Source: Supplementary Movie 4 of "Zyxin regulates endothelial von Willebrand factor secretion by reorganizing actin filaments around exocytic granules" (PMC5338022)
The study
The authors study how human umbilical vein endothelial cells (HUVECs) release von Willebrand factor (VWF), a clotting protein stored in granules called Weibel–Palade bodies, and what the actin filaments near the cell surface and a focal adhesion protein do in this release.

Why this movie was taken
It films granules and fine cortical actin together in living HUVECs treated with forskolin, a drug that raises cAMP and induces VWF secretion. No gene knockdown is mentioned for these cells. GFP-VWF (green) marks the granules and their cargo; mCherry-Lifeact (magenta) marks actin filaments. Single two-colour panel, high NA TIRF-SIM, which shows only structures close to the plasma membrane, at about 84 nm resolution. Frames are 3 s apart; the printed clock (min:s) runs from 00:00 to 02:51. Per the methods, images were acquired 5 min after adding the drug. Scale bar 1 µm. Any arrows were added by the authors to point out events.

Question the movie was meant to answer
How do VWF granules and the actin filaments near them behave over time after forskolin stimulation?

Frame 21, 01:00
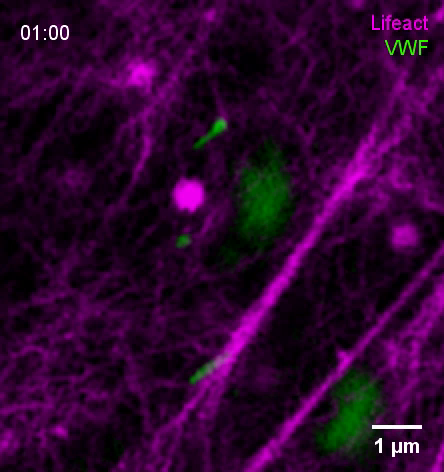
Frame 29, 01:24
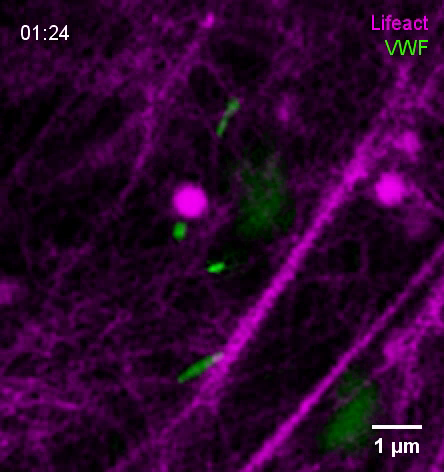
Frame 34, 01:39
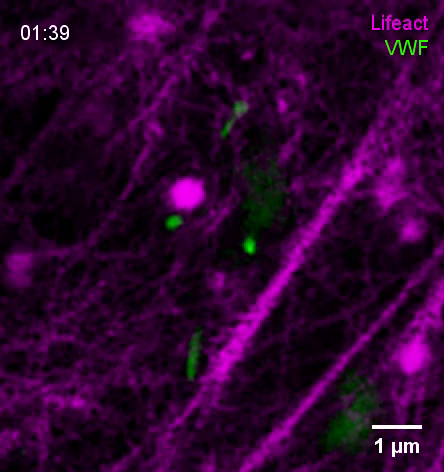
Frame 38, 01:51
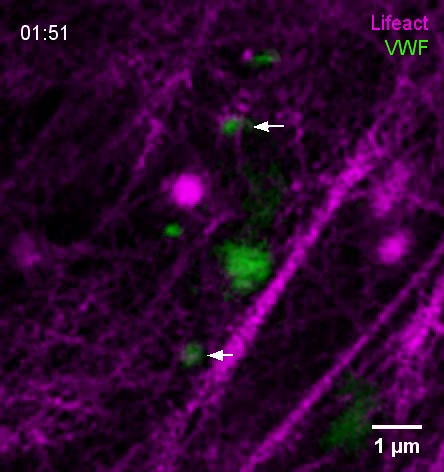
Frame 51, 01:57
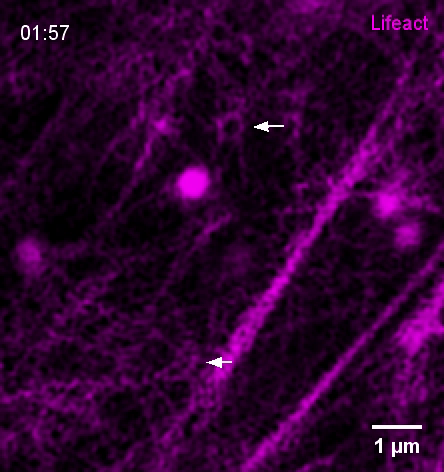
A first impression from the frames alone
Three granules round up within about 6 s after long quiet, and all then gain actin. Seen: only two releases occur in the first 105 s. The third granule then rounds at 01:45, the upper at 01:48 and the lower by 01:51. Lifeact gathers on the latter two by 01:51 and appears as haze in the third cloud by 01:57, whereas no clear gathering occurs on the first two release sites. The earlier notes paired only two of these events and treated coated and uncoated releases as separate classes. Inference: a local or cell-wide pulse (calcium, cAMP/PKA, Rho GTPase or membrane tension) may have triggered fusion and also made the cortex able to nucleate actin. A coat may then depend on when a granule fuses and not only on the granule. Chance clustering of three events remains possible.

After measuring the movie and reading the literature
Three granules fuse close together, probably by chance
Three of the five clotting-protein granules seen releasing in one stimulated cell begin release within six seconds of each other, but only one of them gains a clear actin ring, and such timing is only mildly unusual for five independent events.

Five Weibel-Palade bodies release VWF in this one field of a forskolin-treated endothelial cell. A granule normally collapses from rod to sphere as it fuses and then spreads into a cloud. The first reader saw three start together and proposed a signalling pulse that triggers fusion and prepares the cortex to coat them with actin. The tests this needs, many cells and a signalling sensor, cannot be run here, so the cause is untested.

The close timing is seen. Onsets fall at 15, 36, 105, 108 and 111 s, the last three up to 4.6 um apart. The authors' frozen frames and lateral movement do not explain it. One caution is that the third granule was already compact; its onset is swelling and dimming rather than a rod becoming round. Chance gives three of five within 6 s in 4.9% of draws, 1.7% if they must be the last three, and 9-15% if one or two events were missed. The pattern was picked after looking in a field chosen by the authors, so I regard this as weak.

The shared actin gain is not seen. One of the three, the upper granule, has a ring far above random places. The lower one has no significant ring; its central Lifeact rises, but was already raised while it was a rod, beside a stress fibre. The third has only a late, mobile, diffuse patch, and a Lifeact spot was nearby before it fused. The contrast with the first two granules is also less firm than stated: in their single round frame both show a small Lifeact excess below the test limit, and sampling every 3 s could miss a short coat. Image texture also grew noisier at the time of the later events.

A plain description is that two granules, the arrowed ones, stay compact for 15-18 s before spreading, while three spread within 3-6 s. That fits the paper's delayed expulsion, without adding to it.

No repeat was found. Only Movie 2 could be examined, through authors' arrows, and it is inconclusive. Movie 5 is the same upper granule.

The paper marks the upper and lower events and finds no framework at 15 of 77, so mixed coating is ordinary. The wider idea, that coating depends on time since stimulation, was measured in PMC6166140 for other secretagogues, and histamine-evoked fusions are described as non-synchronous.

I judge independent fusions with mixed coating about 70% likely and a shared pulse about 5%.

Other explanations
1. Coating becomes more likely with time (about 30%, compatible with chance timing). FOR: order of events; PMC6166140 shows such a rise with other secretagogues. AGAINST: filming starts about 5 min after the drug, beyond the 50-200 s rise described there; C lacks a ring within 6 s of D; five events.

2. A local or cell-wide pulse triggers fusion and coating together (about 5%). FOR: three consecutive-frame onsets, P 0.017-0.049 before allowing for selection; D and E spread in one frame. AGAINST: only 1 of 3 has a clear ring, no whole-field Lifeact step, no sensor.

3. Granule- or place-specific coating (about 35%, compatible with chance timing). FOR: D and E stayed near filaments for over a minute; B's cloud opened in an actin-poor patch. AGAINST: not separable from time in one field, and A and B show small Lifeact excesses in their one round frame.

4. Focus or stage shift (about 5%). AGAINST: lateral registration stable, stress fibres unchanged, every scored granule later forms a cloud. A pure z shift is not excluded.

5. C's late haze is a real coat (about 15%). FOR: inside the cloud, persistent. AGAINST: no ring, mobile, late, and a Lifeact spot nearby before fusion.

These answer different questions and do not sum to 100.

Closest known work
PMC6166140 (opened) is nearest: in live HUVECs about 15% of histamine, 40% of histamine/adrenalin/IBMX and 65% of PMA events recruit an actin ring; recruitment is low at 0-50 s and rises over 50-200 s, attributed to time-dependent phenomena. Same: a coat depends on when a granule fuses. Differs: forskolin alone was not in the live time course, and clustering is not tested in the passages read.

PMC8794916 (opened in passages): histamine-evoked fusions are non-synchronous, with rings at some. Differs in stimulus.

PMC5338022 (source, opened): frameworks at 62 of 77 events and delayed expulsion after rounding.

PMC9167223 and PMC13200706: abstracts only. One search on clustering with coat probability gave no match.

Left as new: only a single close-timed triple in one field, not distinguishable from chance.

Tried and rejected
Duplicate frames: 41-60 found and removed. Lateral drift: rejected. Fixed-disc mean Lifeact: confounded by the stress fibre and arrows, replaced by a granule-centred ring score with a random-place null that detects D's visible ring. That score is insensitive to filled signal, so it cannot rule out a filled coat at A, B, C or E. Free registration of Movie 5 failed; with one shared offset +18 s led at four of seven scales with low correlations, and side-by-side frames settled it. Automatic Lifeact blob counting mostly picked up stress fibres and was not used.

